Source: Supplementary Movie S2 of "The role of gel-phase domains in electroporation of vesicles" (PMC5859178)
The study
The authors apply short electric pulses to giant unilamellar vesicles (GUVs, cell-sized lipid bilayer spheres, no living cells) made of gel-phase lipid (DPPC), fluid-phase lipid (DPhPC) or mixtures of both, and film how they respond.

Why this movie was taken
It is the pure gel-phase (DPPC) case, for comparison with pure fluid-phase vesicles. One GUV, single panel, bright field, no fluorescence shown. The vesicle was prepared with 200 mM sucrose inside and 200 mM glucose outside; the refractive index difference between these gives the image contrast between inside and outside. It sits between two electrodes and receives one 500 µs pulse of 595 V/mm, the third at this strength; earlier pulses were given about 5 min apart. The file opens with a title card. Playback is sped up 2.5 times; the stated observation period is 153 s; images were taken at roughly 10 to 25 per second. No clock is printed, and the moment of the pulse and the field direction are not marked. Scale bar 20 µm.

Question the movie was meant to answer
What, if anything, happens to the size, shape and contrast of a gel-phase vesicle during and after the pulse?

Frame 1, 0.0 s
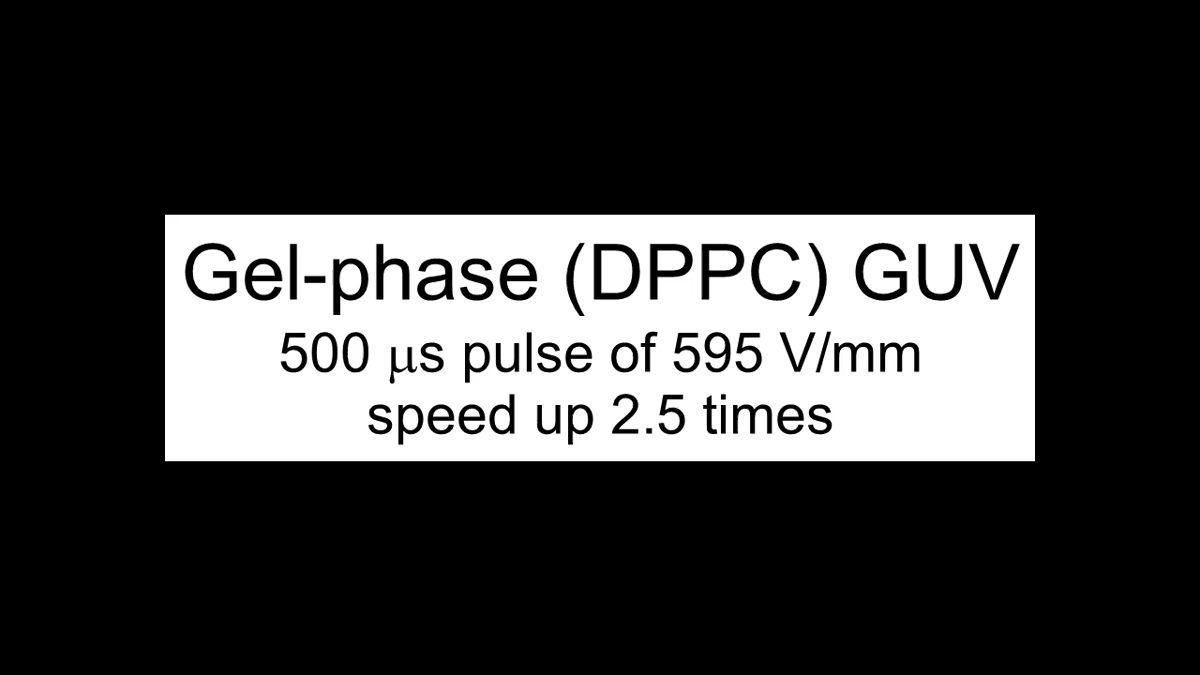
The system is a single lipid bilayer closed into a cell-sized sphere, with no proteins, cytoskeleton or metabolism, so any response must come from the lipid, the enclosed sugar solution and the field. DPPC melts near 41 °C, so at room temperature its saturated chains are stiff and tightly packed. Unlike a fluid bilayer, this gel resists bending and shear, and its molecules barely diffuse sideways. The membrane holds sucrose inside and glucose outside, and the resulting refractive index difference will report leakage: if lasting pores let the sugars exchange, the interior should lose contrast.

During a pulse, ions pile up against the insulating bilayer and raise the transmembrane voltage most at the poles facing the electrodes, where pores are expected. In fluid vesicles, pores usually reseal quickly as lipids flow and line tension pulls the edges shut. A gel membrane might instead crack or wrinkle, and its defects could stay open because the lipids cannot easily flow back; the movie will test this.

The frame is only the title card, naming the lipid and the 500 µs, 595 V/mm pulse, so the vesicle's state is not yet visible. It has already taken earlier pulses, so it may not start as an intact, smooth sphere.

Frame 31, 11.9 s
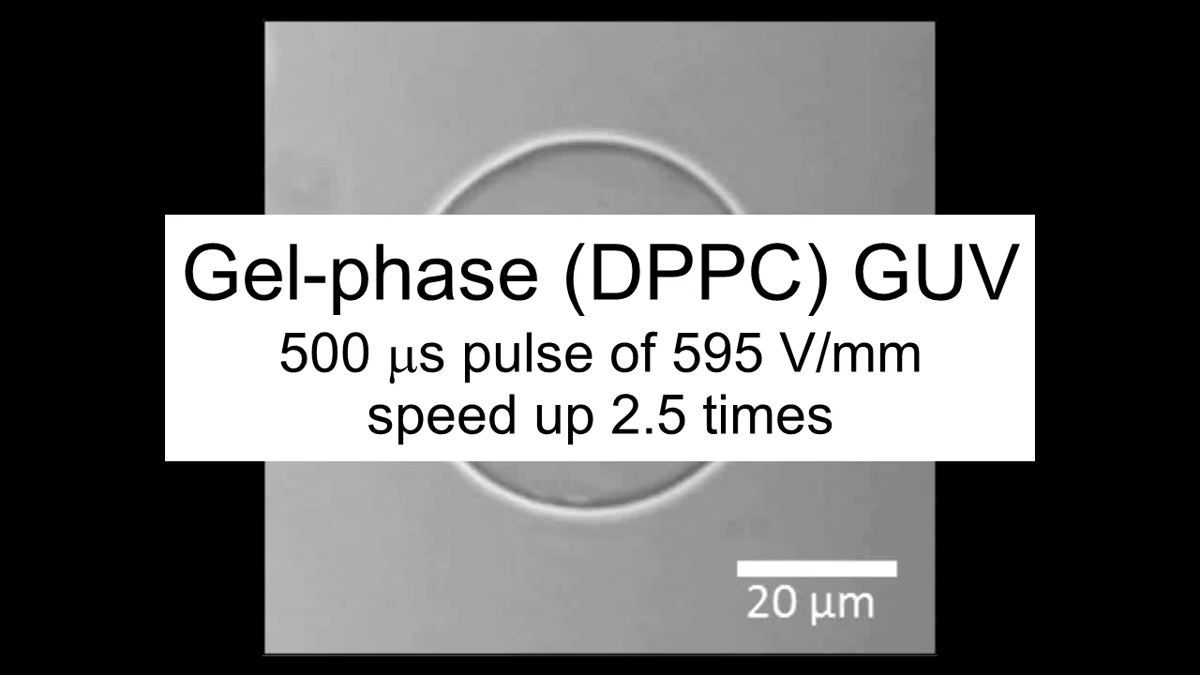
The vesicle still holds a sugar difference across a mostly sealed membrane. Its visible upper and lower edges keep a crisp bright-and-dark rim, which would fade if sucrose and glucose had fully mixed. These edges fit one circle about 48 µm across, with no large wrinkle or facet, so the two earlier pulses probably did not collapse or badly crumple the shell, as I had allowed they might. A small irregularity just inside the lower edge could be a fold, attached lipid or an old defect.

At this size, the field could in principle drive the voltage at the facing poles to about 20 V if charging were complete, far above the roughly 1 V that breaks down fluid bilayers. Slow charging in dilute sugar solution, or pore opening, would keep it lower. Rupture is therefore plausible even for stiff DPPC. The caption hides the vesicle's sides, so damage there cannot be excluded, and no response to this pulse is yet evident.

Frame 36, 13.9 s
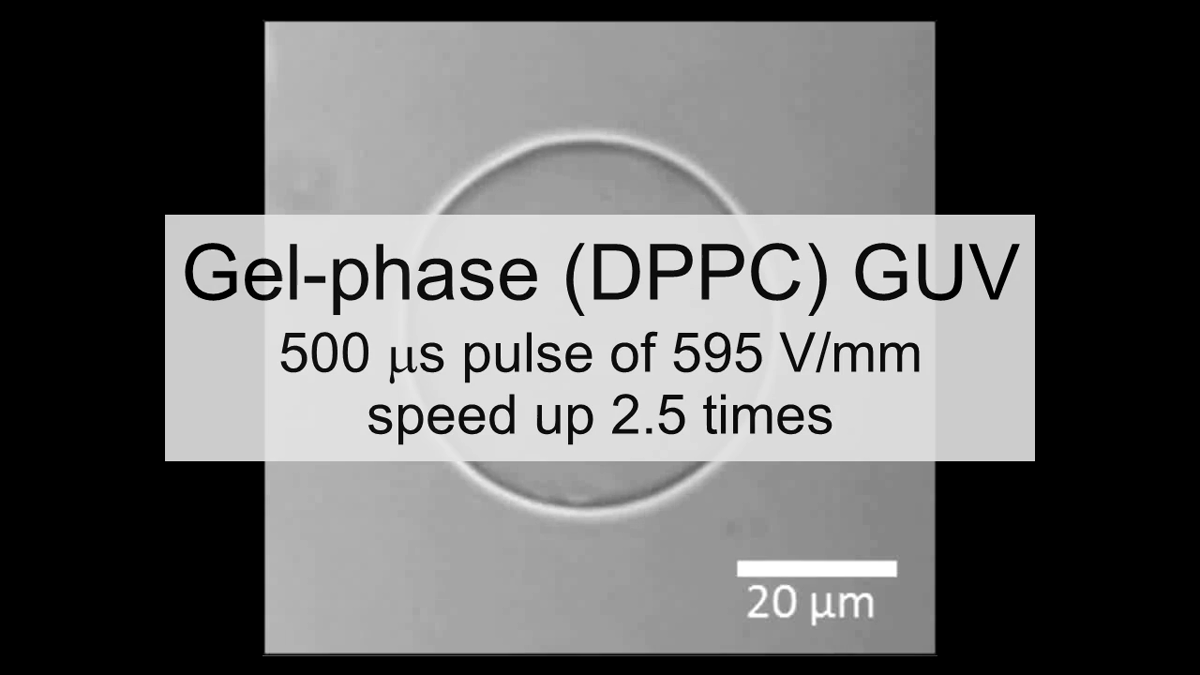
The vesicle shows no visible response over this interval. Its upper and lower edges keep the same curvature and bright-and-dark rim, so the membrane has neither collapsed nor let its sucrose and glucose visibly equalise. As the caption turns translucent, the flanks show faintly and close the outline into a nearly round shell, making large-scale damage there less likely, although small cracks or folds could still be hidden.

A near-sphere has little spare area to take up stretching, and gel-phase DPPC resists extension, bending and in-plane shear. An abrupt electrical stress would therefore probably be relieved by local fracture or buckling rather than smooth elongation. The irregularity inside the lower edge persists, which fits a fold, attached lipid or a defect that cannot relax by lipid flow, but it does not show an open pore. The pulse time is unmarked, so this stability cannot yet be called resistance to it.

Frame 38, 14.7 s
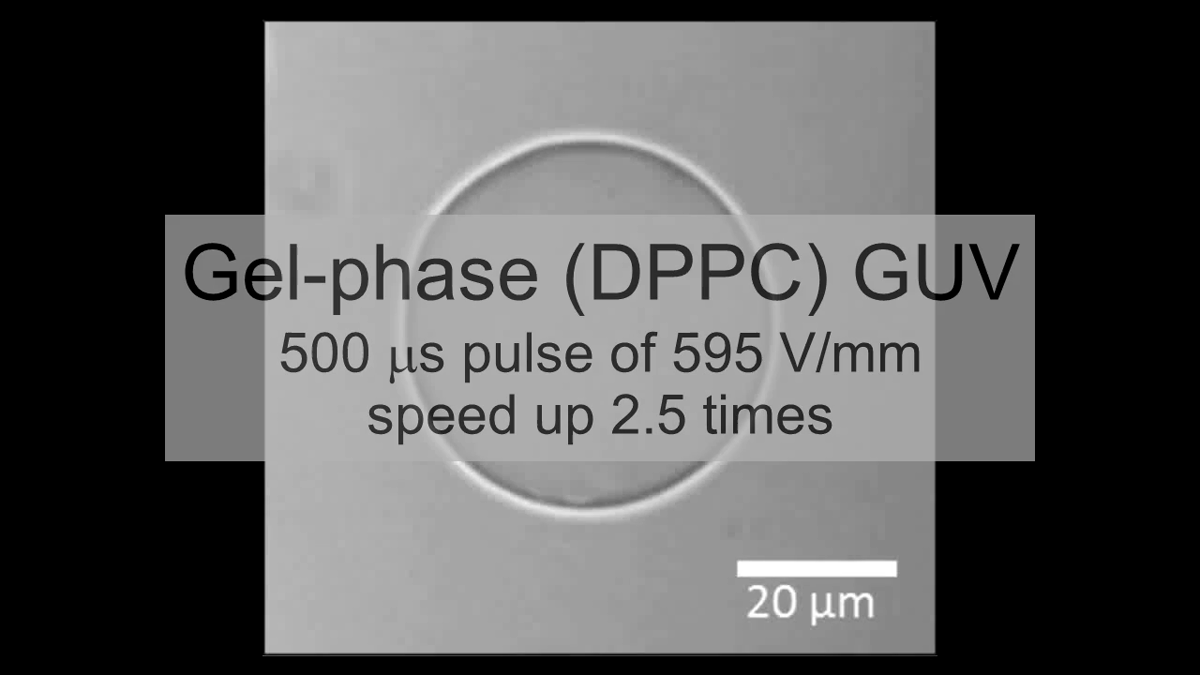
The vesicle again shows no visible response, and its shell still keeps the two sugar solutions apart. With the fading caption, both flanks can now be traced. The shell is about as wide as it is tall, roughly 48 µm, with no gap or large dent, which strengthens the earlier reading that its sides are intact. One shoulder of the upper edge looks slightly straighter than a true circle. This could be a shallow facet, which a gel shell can hold because its lipids do not flow to smooth it, but it is too subtle to call a change.

If the stated 153 s observation period is shared evenly among the frames, the interval spans about 1 s of real time or less. Sugar would diffuse across the interior in roughly that time, but the size of a hole would limit the exchange, so only a gap tens of micrometres wide would have dulled the rim already. Smaller holes would leak far more slowly and remain possible. Nothing here shows whether the pulse has been delivered.

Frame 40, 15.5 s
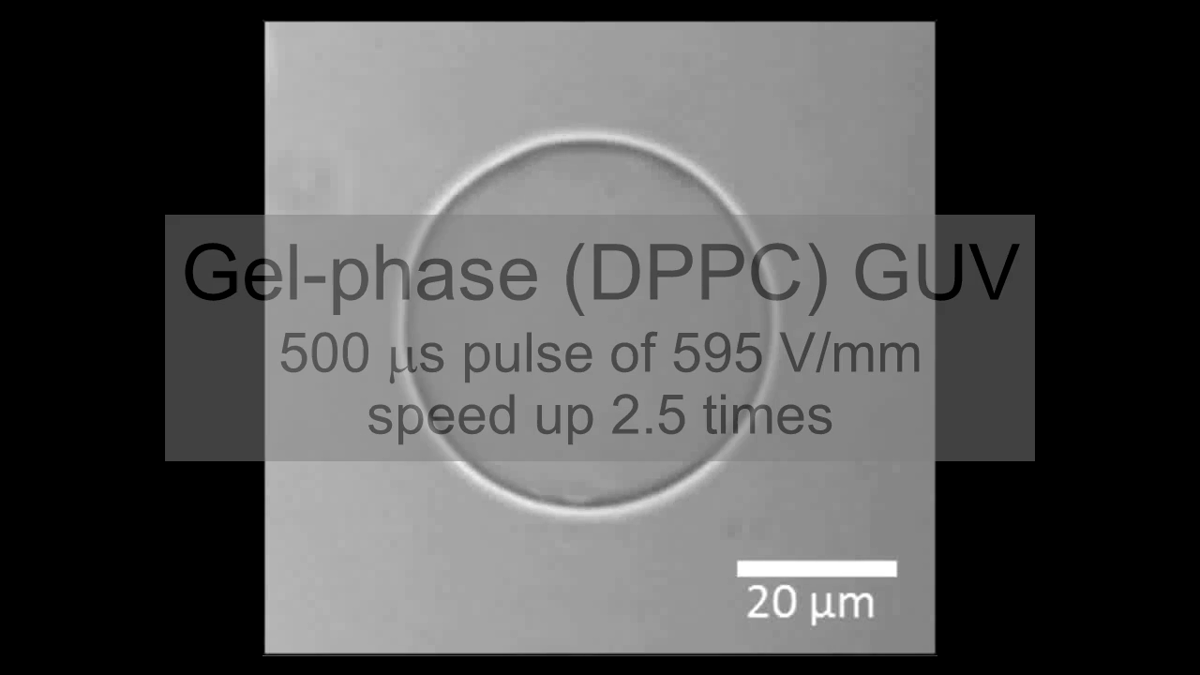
The vesicle stays closed and nearly spherical, with no clear response over about a second of real time. Its diameter is unchanged at about 48 µm and the rim stays continuous along the flanks, so its membrane still separates most of the sucrose from the glucose. The straighter shoulder of the upper edge is a little easier to see now, but the difference is too small to count as new buckling. Its persistence fits a shallow facet that solid-like DPPC cannot smooth out by flow.

This brief stability says little about small leaks. For a vesicle this large, diffusion of sugar through a hole 1 µm in radius should take close to a minute, and only a very wide gap would dull the rim within a second. Smaller defects from the earlier pulses therefore remain possible, and slow fading over the longer recording will test for them.

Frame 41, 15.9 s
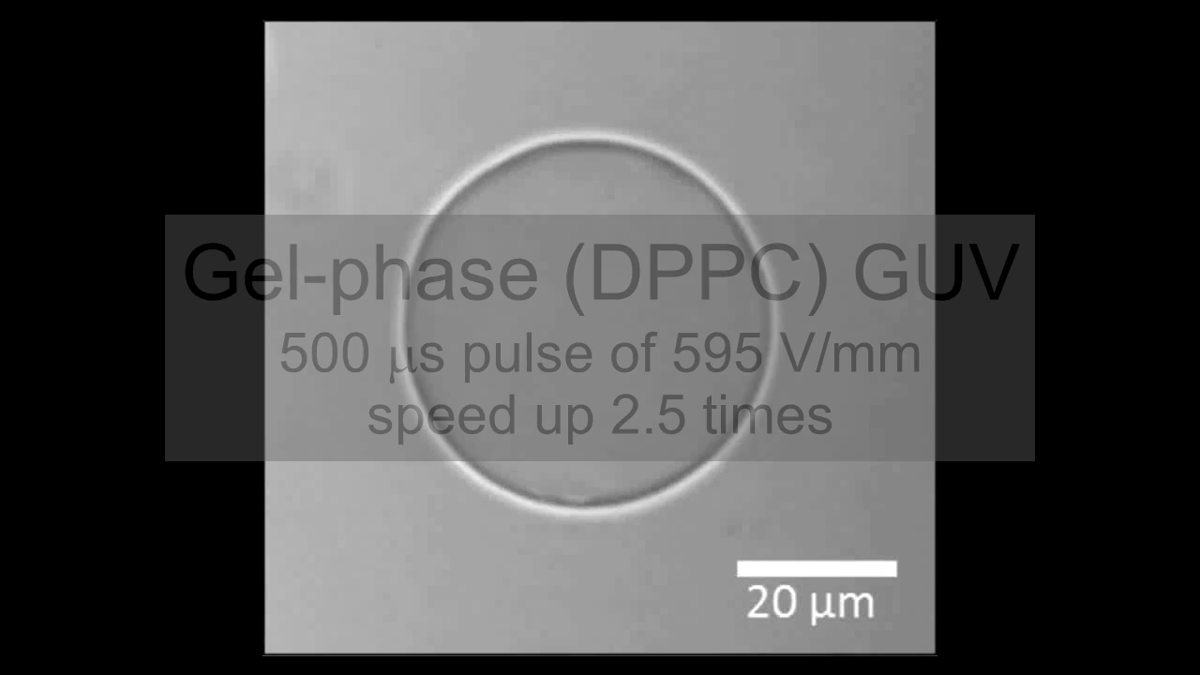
The vesicle shows no visible response over this interval, probably less than half a second of real time. It remains a closed, nearly round shell about 48 µm across, and its rim keeps the same contrast where the caption does not cover it, so most of the sugar difference persists. The apparent brightness shift across the flanks comes from the fading caption, not from sugar leakage.

The constant size also fits osmotic balance: with 200 mM sugar on each side, little net water flow is expected. Shrinkage would therefore probably require both loss of contents and loss or folding of membrane, and neither is evident. The straighter upper shoulder and the irregularity inside the lower edge stay in place, consistent with features held in solid-like DPPC. Fine cracks or small pores could still escape detection, and nothing here tells us whether the pulse has been delivered.

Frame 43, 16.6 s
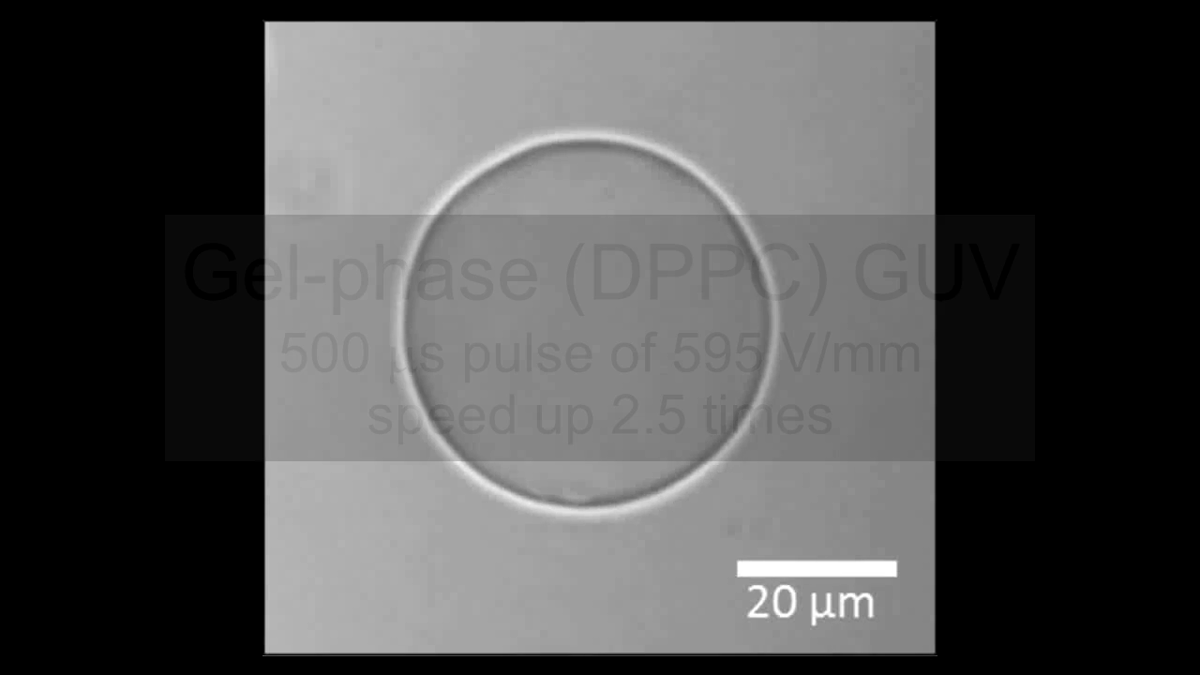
The vesicle again shows no visible response, over roughly a second of real time or less. With the caption almost gone, its flanks show the same continuous bright-and-dark rim as its upper and lower edges. The shell therefore has no gross tear around its visible outline, whichever sides face the electrodes, and still keeps much of its sucrose apart from the outside glucose. It stays about 48 µm across, and the straighter upper shoulder and the irregularity inside the lower edge persist.

This stability speaks only to lasting damage. The camera took images 40 to 100 ms apart, and the frames shown here are probably several times further apart, so a brief deformation during a 500 µs pulse could pass unseen. A crack or crease in solid-like DPPC would probably outlast the pulse because its lipids cannot readily flow back, so later frames could still record it. Whether the pulse has been delivered remains unknown.

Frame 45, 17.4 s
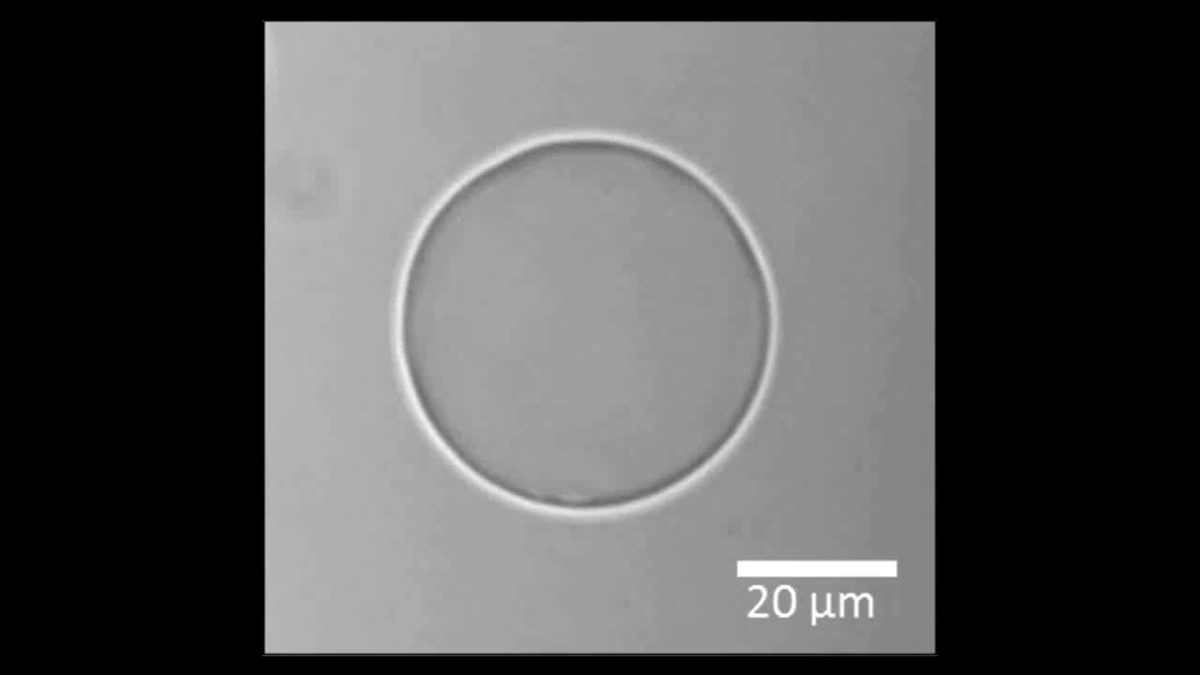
The vesicle shows no visible response over this interval, and its now unobscured outline gives the baseline against which later damage can be judged. The DPPC shell remains closed and about 48 µm across, with a continuous bright-and-dark rim, so no wide tear is visible at its midplane and much of the sugar difference probably persists. The straighter upper shoulder and the irregularity inside the lower edge have not relaxed, as expected if solid-like lipid holds them in place.

The interior is nearly as bright as the surroundings, so the edge, where light bends between sucrose and glucose, carries most of the contrast. My opening expectation that leakage would mainly dim the interior therefore needs adjusting: the rim is the better gauge, though a focus shift could also alter it. Small pores, or cracks facing toward or away from the viewer, could still be missed, and this stability does not show whether the pulse has been delivered.

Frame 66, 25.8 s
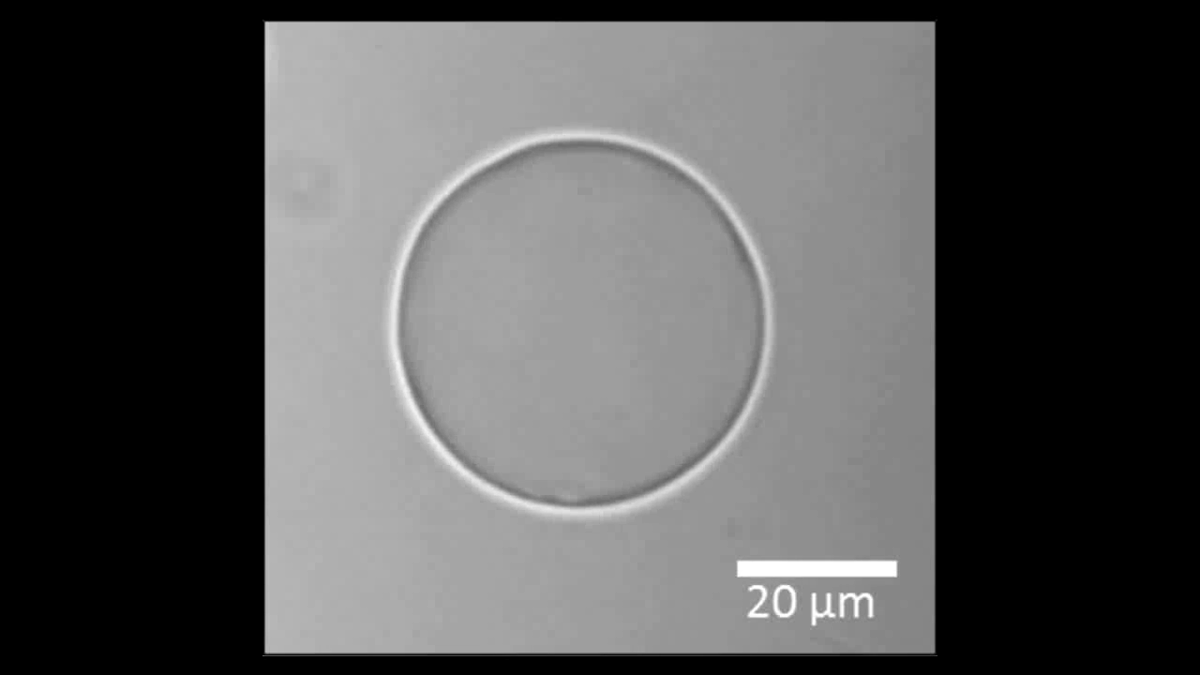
The DPPC shell still shows no clear response, and this longer interval, perhaps 6 to 10 s of real time, argues against a substantial leak. The rim holds its strength within about 1%, whereas a hole 1 µm in radius open throughout should have removed roughly a tenth or more of the sucrose-glucose difference. Any persistent opening left by the earlier pulses is therefore probably much smaller, although rim contrast is only a rough gauge.

The vesicle stays about 48 µm across and drifts by roughly half a micrometre toward one side relative to nearby debris. Gentle flow or thermal motion could explain so small a displacement, so it is not evidence of the pulse. The irregularity inside the lower edge moves with the shell, suggesting that it belongs to the membrane or is attached to it, and the shallow facet persists. Whether the pulse has been delivered remains unknown.

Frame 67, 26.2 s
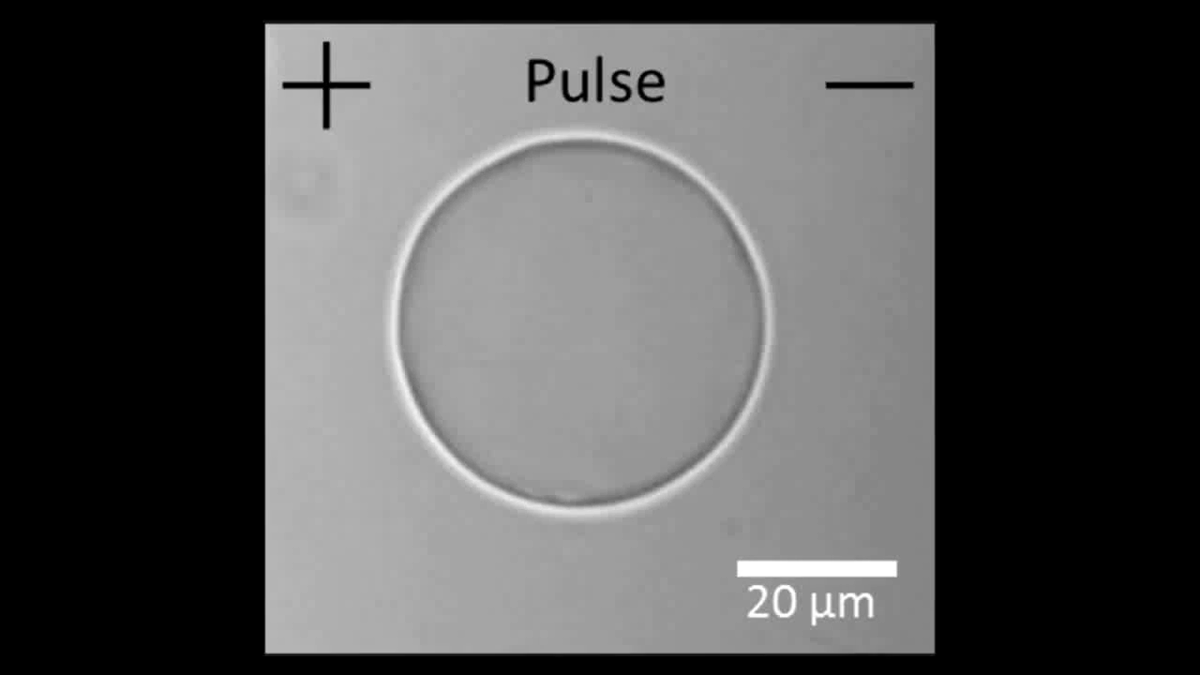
The movie now carries a pulse label and electrode signs, so the direction of the field is known even if its exact moment is not. The field runs across the vesicle, and the flanks facing the two electrodes are its poles. The induced voltage should peak there and fall toward zero on the circle midway between them. Even partial charging could exceed 1 V, so nanoscopic pores or cracks are plausible at the poles, though none is visible here.

The shell remains about 48 µm across, with both polar flanks continuous and the rim contrast unchanged. The shoulder on the positive-electrode side looks perhaps slightly straighter, but it was already flattened, and the difference is too small to call new buckling. If this frame follows the 500 µs pulse, any elastic stretch may already have recovered. If it precedes it, the response is still to come, because a label can announce a pulse before it arrives. Lasting creases or rim fading should reveal damage afterward.

